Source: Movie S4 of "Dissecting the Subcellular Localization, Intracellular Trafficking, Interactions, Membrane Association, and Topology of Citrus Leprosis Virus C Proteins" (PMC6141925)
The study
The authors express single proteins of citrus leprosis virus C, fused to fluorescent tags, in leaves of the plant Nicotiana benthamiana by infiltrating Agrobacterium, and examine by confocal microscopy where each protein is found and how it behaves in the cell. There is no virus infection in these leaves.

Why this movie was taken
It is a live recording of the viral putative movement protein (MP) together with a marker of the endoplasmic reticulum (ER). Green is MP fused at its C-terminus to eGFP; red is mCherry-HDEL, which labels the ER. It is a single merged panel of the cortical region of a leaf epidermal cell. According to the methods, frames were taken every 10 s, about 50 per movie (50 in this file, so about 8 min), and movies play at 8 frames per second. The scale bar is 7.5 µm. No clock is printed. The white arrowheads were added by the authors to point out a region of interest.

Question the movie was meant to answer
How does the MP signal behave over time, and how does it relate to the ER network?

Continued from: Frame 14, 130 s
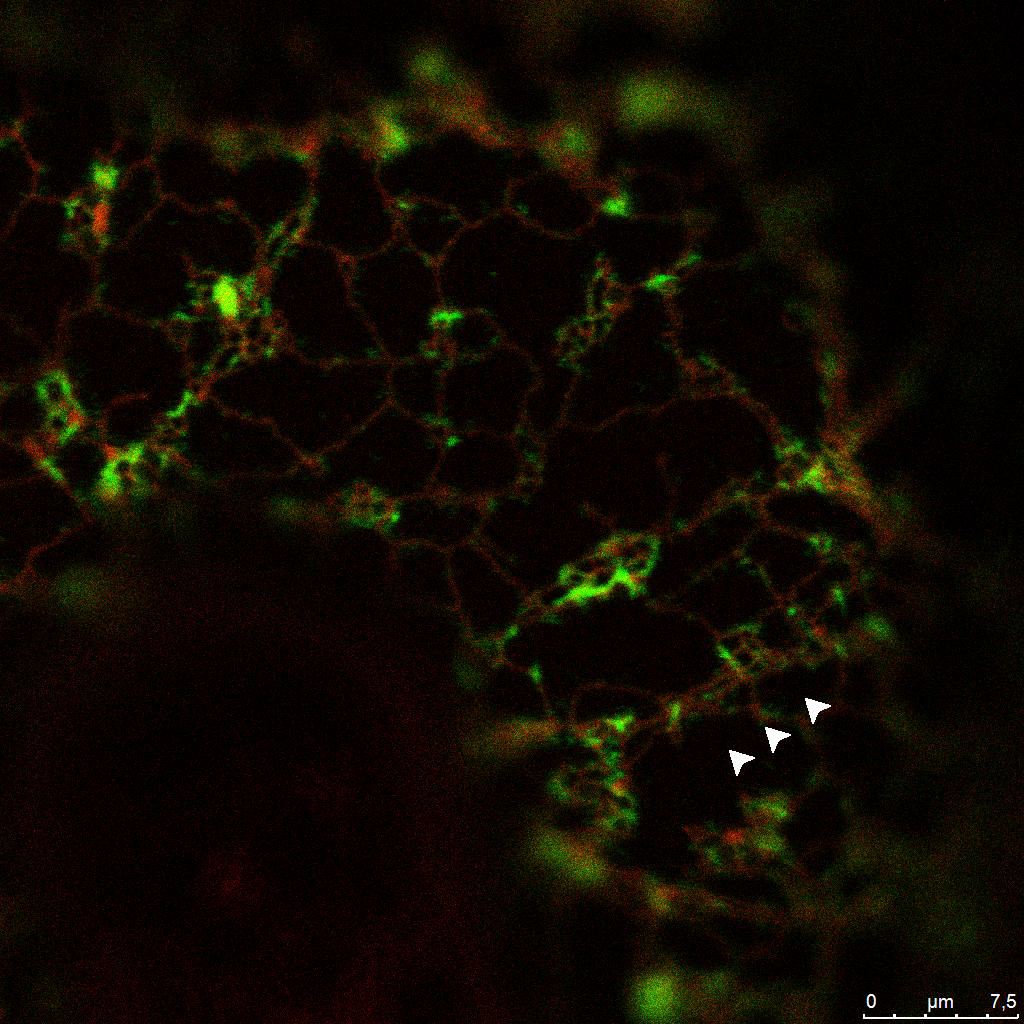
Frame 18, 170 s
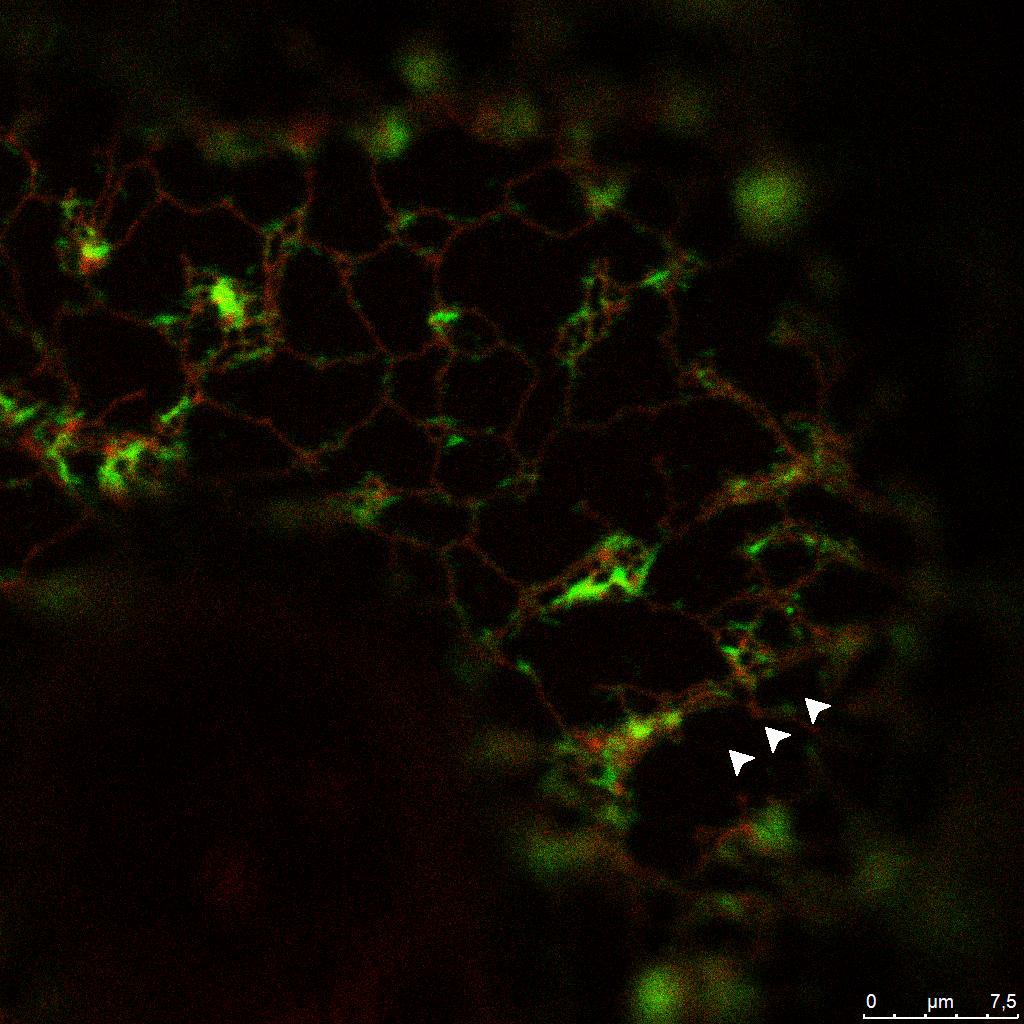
The cell now moves an MP pool along the ER strand beside the arrowheads, where none was seen to travel before. An MP clump appears on this strand by 150 s, lies about 3 µm along it by 160 s with a faint remnant behind, and by 170 s has probably passed an almost stationary MP spot and joined the top of an MP-rich ER column at the strand's inner end. If it is one clump, 0.3–0.4 µm/s fits actin–myosin transport. The strand persists as an HDEL-labelled tract with little MP left, so MP can move along existing ER, either within the membrane or on a body tethered to it. HDEL thickens around the arrival site, so some ER may travel too.

In a separate patch near the mesh border, an MP clump and an HDEL-rich swelling, previously apart, now meet and partly overlap, suggesting that such domains can be brought together.

The large dense patch is squeezed narrow, then partly reopens around its held core. The central bar still holds.

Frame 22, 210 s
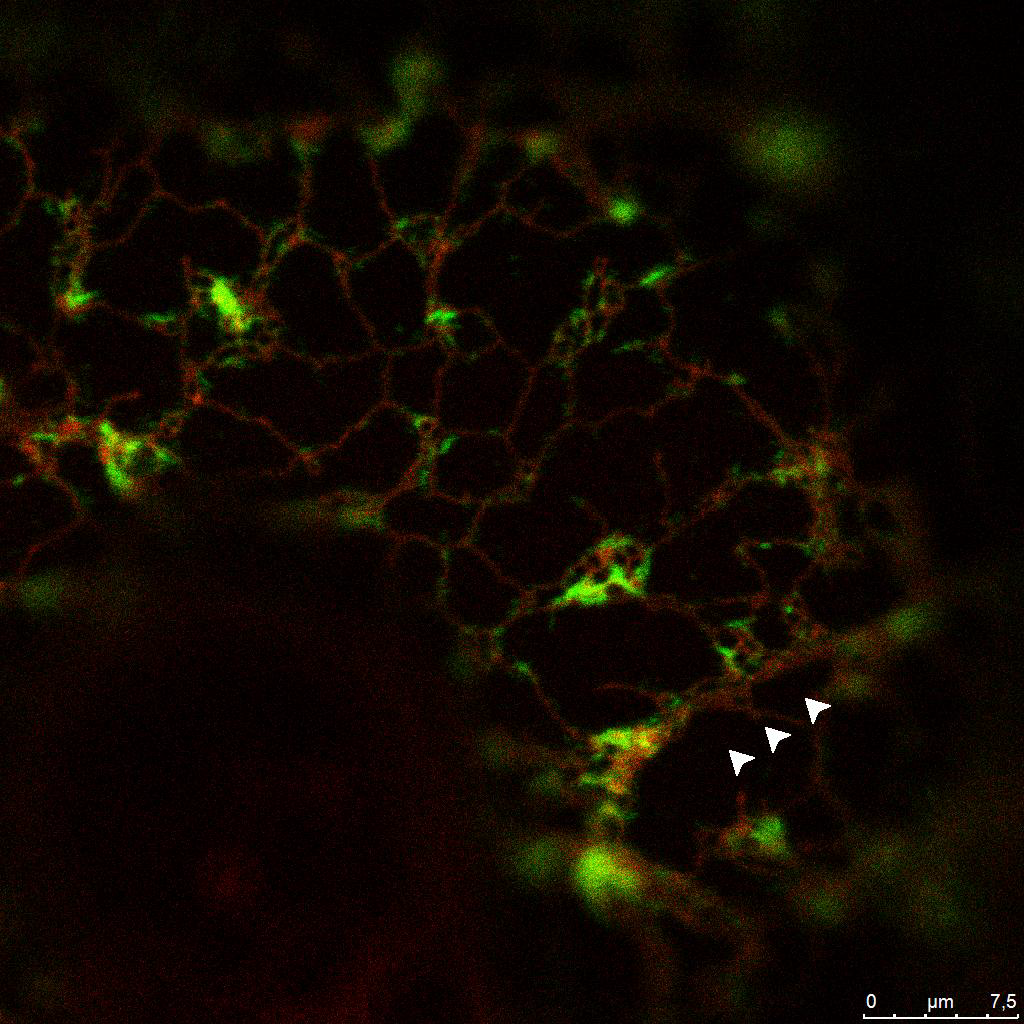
The cell reverses MP traffic along the strand beside the arrowheads, so this ER-lined route carries cargo both ways. An MP clump, probably one of those near the column at 170 s, runs back about 4 µm by 180 s and nearly 5 µm more by 190 s, then slows and goes out of focus at the mesh edge. HDEL stays along the strand as MP departs, so the clump moves past existing ER. Opposed actin tracks or motor switching could explain the reversal.

By 200 s an MP streak lies on this strand, and by 210 s MP has built up at the column top; the streak may have supplied it. A large, out-of-focus MP body also travels roughly 3 µm per 10 s from 190 s to the column base, with hazy, HDEL-labelled strands behind it. The column therefore behaves as an exchange point, rather than simply a destination.

Elsewhere, an MP-rich body near the mesh border creeps about 2.5 µm in 40 s beside MP-edged rings. The dense patch's core and the central bar hold.

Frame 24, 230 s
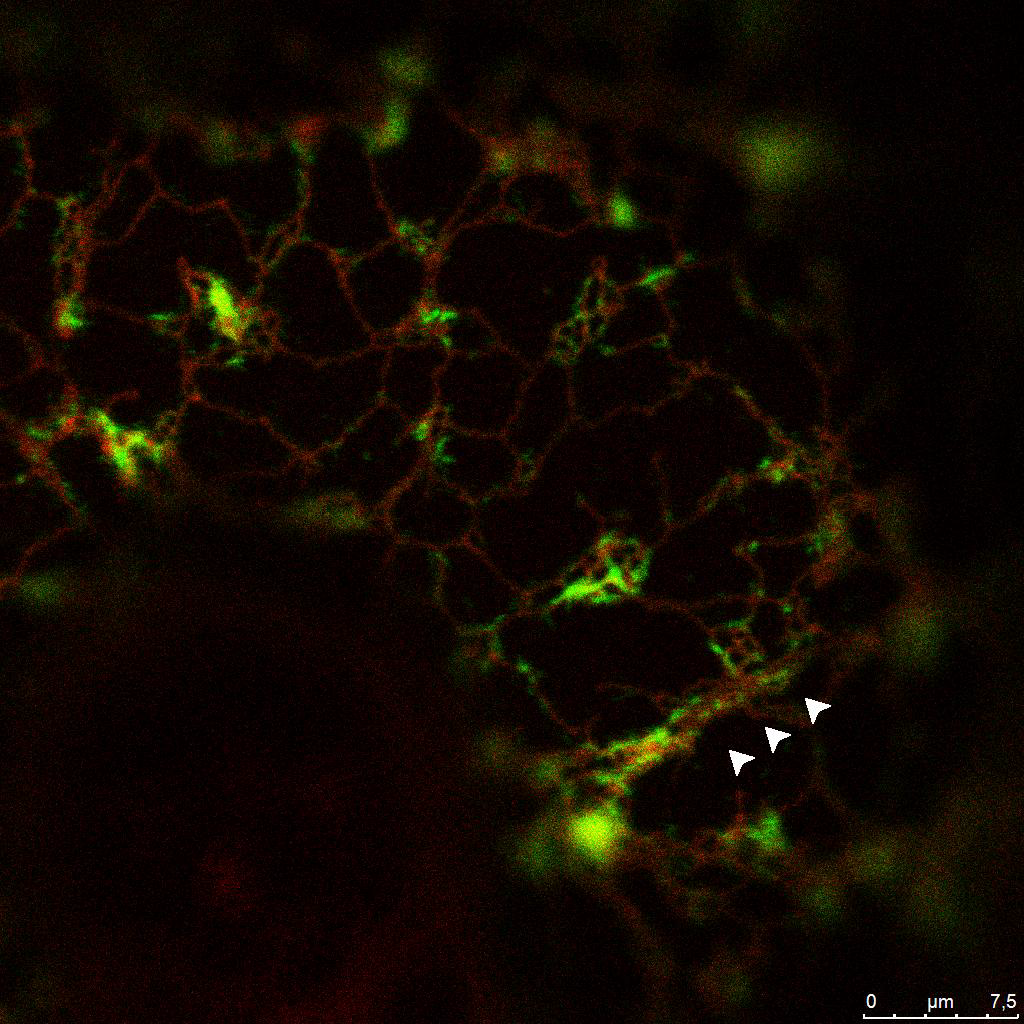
The cell is now drawing the MP-rich ER of the column out along the strand beside the arrowheads, rather than sending a single clump. By 220 s the column top has stretched into a slanted band in line with the strand, and by 230 s MP streaks reach about 6 µm beyond its earlier front, toward the mesh edge. HDEL forms parallel threads between these streaks, so membrane probably moves with MP here, unlike the clump that slid past existing ER; the brighter HDEL across the whole field is only raised detection, so thread brightness does not show added ER. Actin–myosin pulling that bundles tubules would explain the stretching, although the farthest streaks could have come from the edge.

Meanwhile the large MP body at the column base advances about 1.4 µm by 220 s, then only 0.7 µm, and becomes more compact as the hazy ER behind it clears. Slowing where it meets the column again suggests capture by the mesh. The column thus receives and exports MP, supporting its role as an exchange point.

The dense patch and central bar still hold, so this pull is local.

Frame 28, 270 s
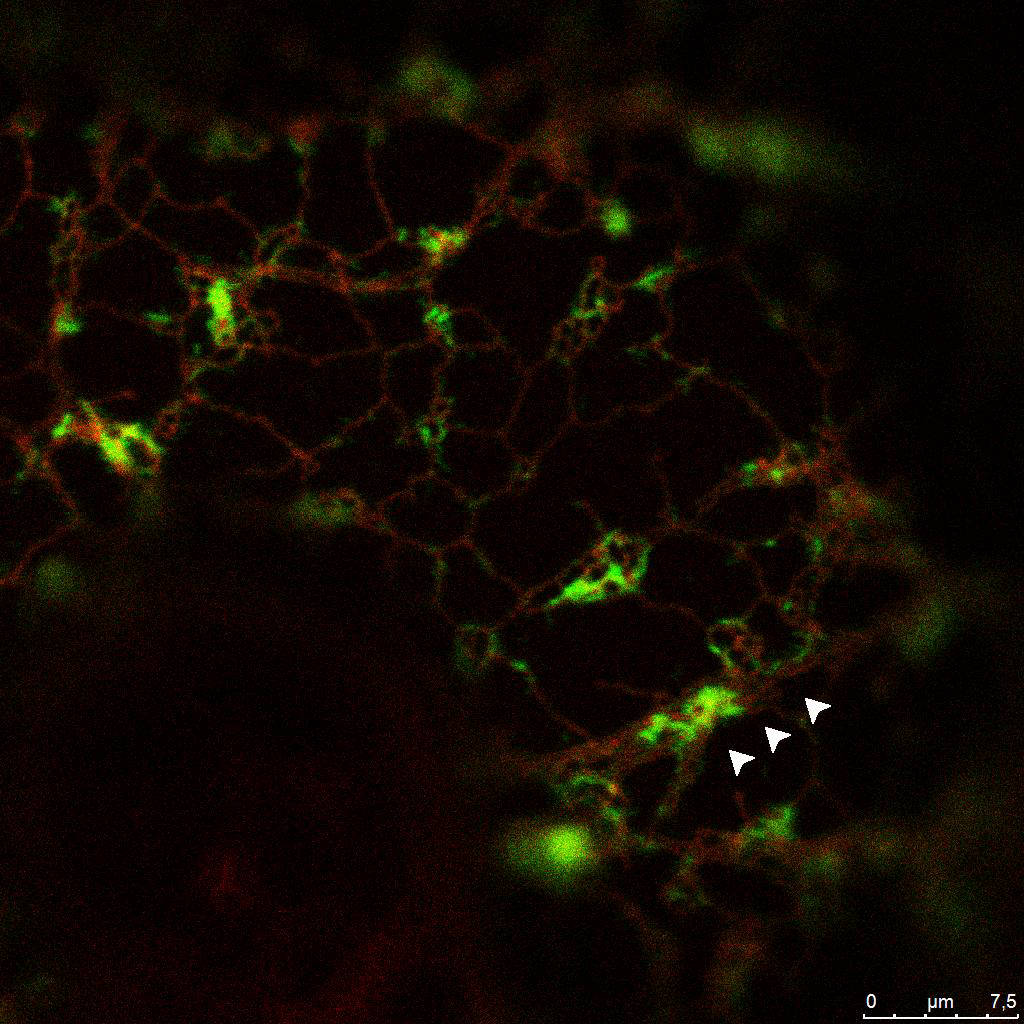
The cell gathers the stretched MP along the arrowed strand into a body that leaves the column, rather than keeping it as a continuous band. By 240 s the farthest MP streaks have faded while HDEL still marks that tract; the rest condenses and advances about 1.5 µm per 10 s, then 1 µm. A second clump, leaving the column by 260 s, moves about 2 µm and joins its rear by 270 s. The leader travels more slowly than earlier clumps, with HDEL woven through it and an HDEL-labelled side branch trailing below, so it is probably dragging attached ER. The column is left as loose MP-edged loops.

The large MP body drifts about 1.7 µm away from the column base, which weakens the idea that it was firmly captured there.

In the upper mesh, HDEL-rich strands thicken from the border to a junction by 250 s and on to a neighbouring MP patch by 260 s, with little MP. ER bundling or flow can therefore occur without MP. The dense patch's core holds. The central bar keeps its site, but its single line of MP, about 2 µm long, has become a rounder group of short parallel stripes by 270 s, so a fixed site need not mean a fixed arrangement.

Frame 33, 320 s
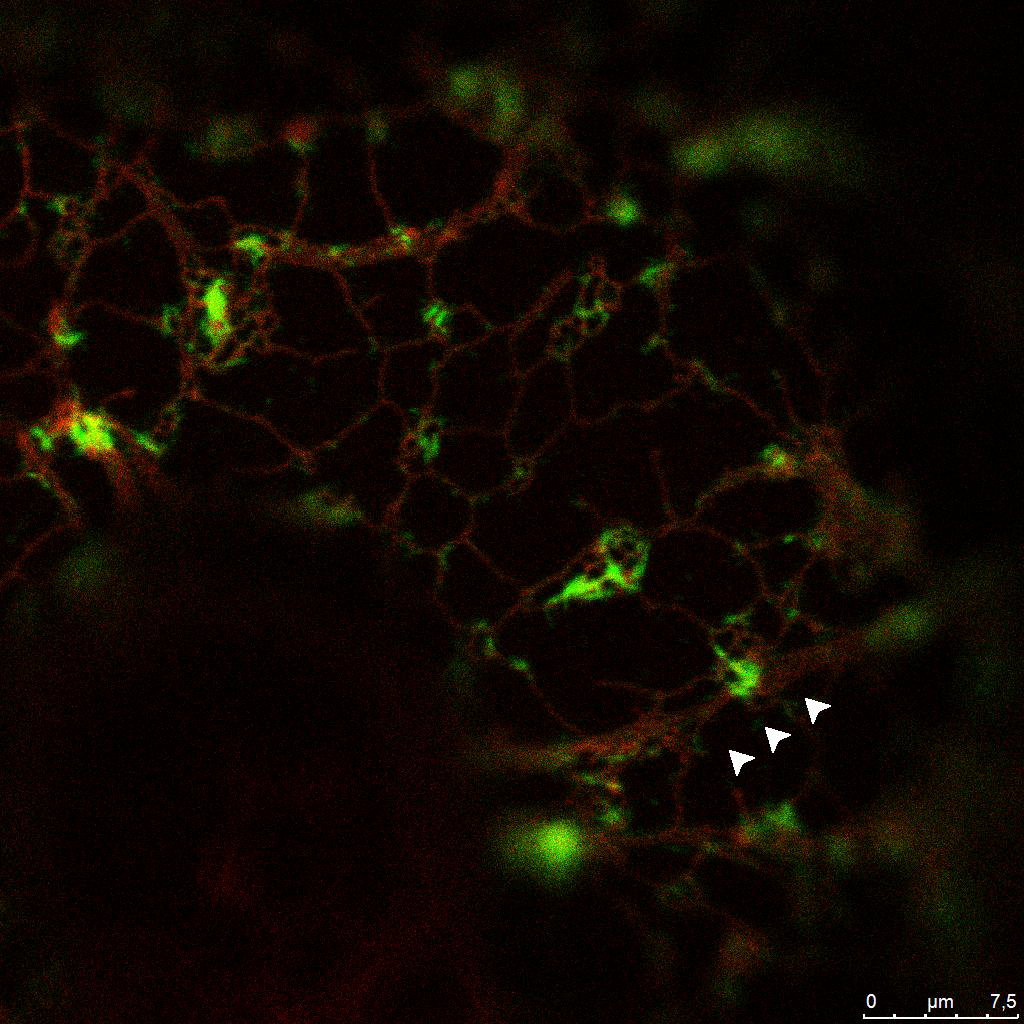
The cell splits the MP-bearing body on the arrowed strand, keeping part on the mesh and sending the rest onward. The merged body creeps about 1.2 µm per 10 s until 300 s, when it spreads against the small ER ring cluster. By 310 s one piece stays there while another lies nearly 5 µm ahead, reaching the mesh edge out of focus by 320 s. Faster travel after separation would fit escape from tethered ER. HDEL persists along the strand, so this MP again passes along existing ER.

In the upper mesh, MP previously held at a junction spreads along the strand from 290 s, its front advancing about 2–3 µm per 10 s, while some stays at the junction. An HDEL-rich strand thickens behind it and replaces finer tubules, suggesting ER bundling or bulk flow with MP.

The MP-rich patch that took in the swelling at 70 s is meanwhile drawn together: its loops close into a hub about 2 µm across, shifted about 1.5 µm, and HDEL-labelled strands now fan out beneath it. MP and ER condense together here, probably under actin–myosin pull. Fine HDEL-labelled tubules multiply beside the central bar, whose stripes hold their site.

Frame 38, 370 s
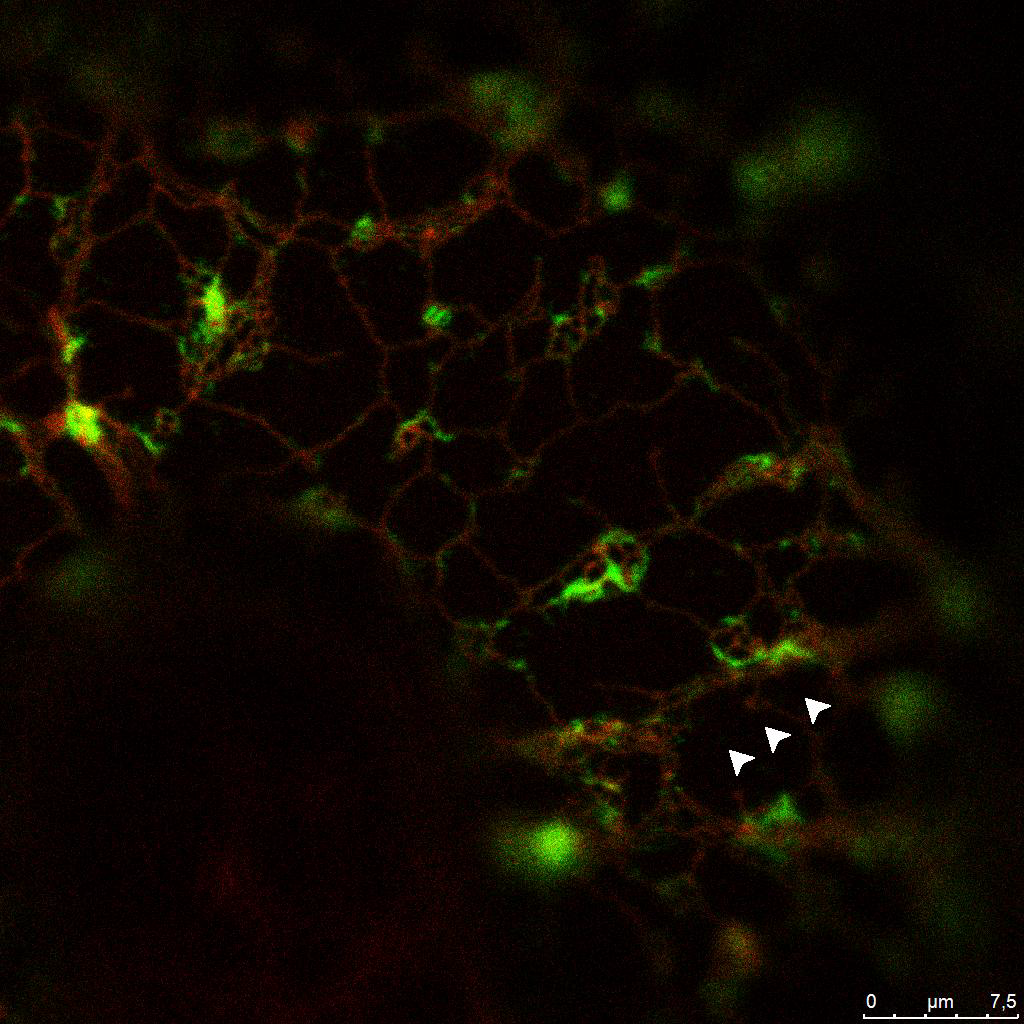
The cell pulls part of the MP left on the arrowed strand back out without freeing it. The piece on the small ring cluster creeps until 350 s, then by 360 s its leading side stretches about 1.7 µm toward the mesh edge and nearly stops. Its trailing end still curves around the rings, so this looks like actin–myosin pulling on a tethered domain, unlike the fragment that got away and now drifts, out of focus, at the mesh edge.

In the upper mesh, the MP front makes its fastest step, about 4.5 µm by 330 s, then disappears from the focal plane by 340 s. The thick strand it followed frays into finer tubules, so ER bundling is reversible. Along the arrowed strand, HDEL likewise piles up at the column top by 350 s and spreads into open tubules with small MP patches among them by 370 s.

The condensed hub moves less than 1 µm more, then parks as a compact MP- and HDEL-rich body joined by several ER strands. At the outer mesh edge, hazy HDEL-rich ER thins while the tract leading inward thickens and MP spreads along it, possibly ER being drawn into the cortex. The central bar's site, dense-patch core and large MP body at the column base stay put.

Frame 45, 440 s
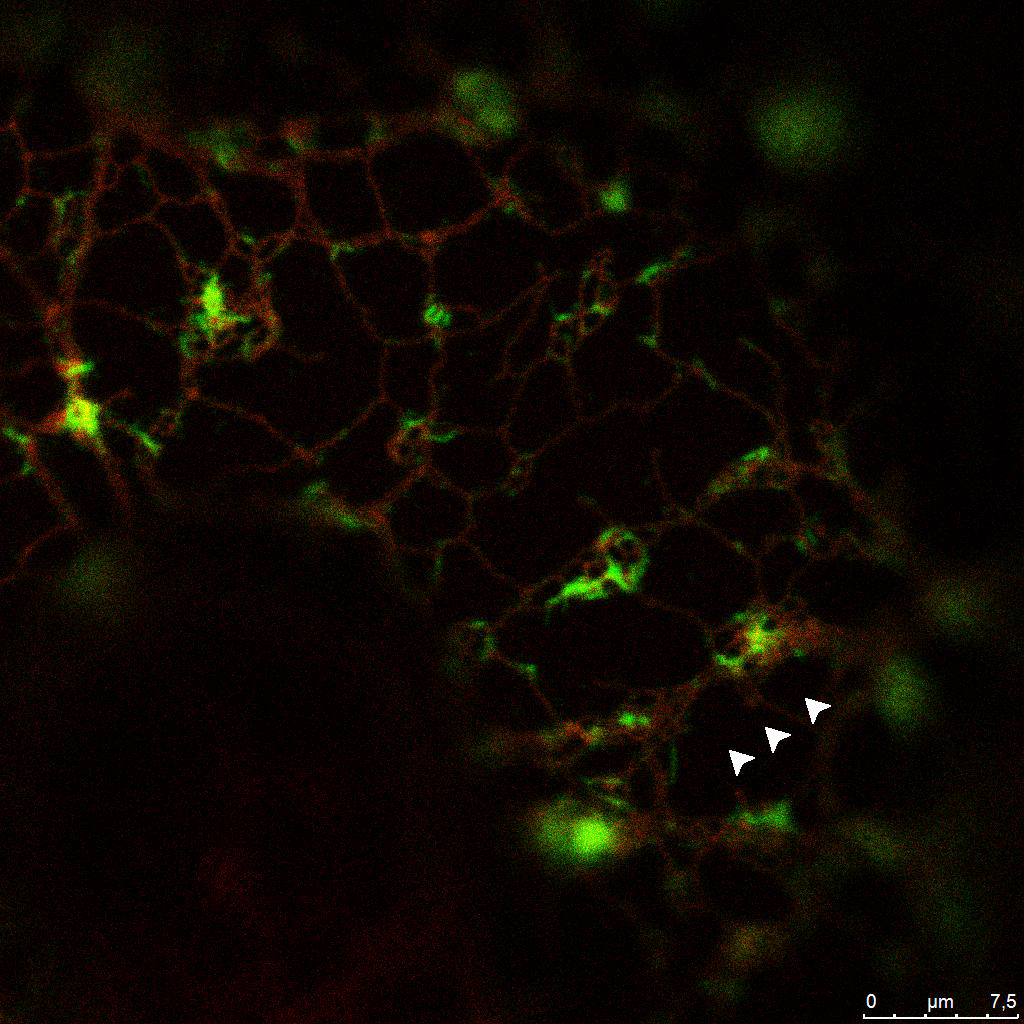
The cell lets the MP piece that was stretched from the small ring cluster recoil, supporting the view that it was tethered. Its leading side draws back just over 1 µm by 390 s, then MP remains a compact patch on the rings, overlapping HDEL more closely. Loss of actin–myosin pull, or its redirection, could allow this.

Along the arrowed strand, the ER bundles again without much MP. HDEL gathers at the column top by 380 s, extends toward the ring cluster, forms a broad tract by 400–420 s, then thins. ER flow or bundling can therefore pass beneath a parked MP domain without carrying it off. Only at 440 s does a separate MP clump from the column top advance, by nearly 2 µm.

The large MP body at the column base waits until about 400 s, then moves nearly 2 µm back toward the column, slowing at the end; its earlier drift was thus reversible. Upper ER strands bundle, then reopen as polygons. The central bar's site and dense-patch core hold.

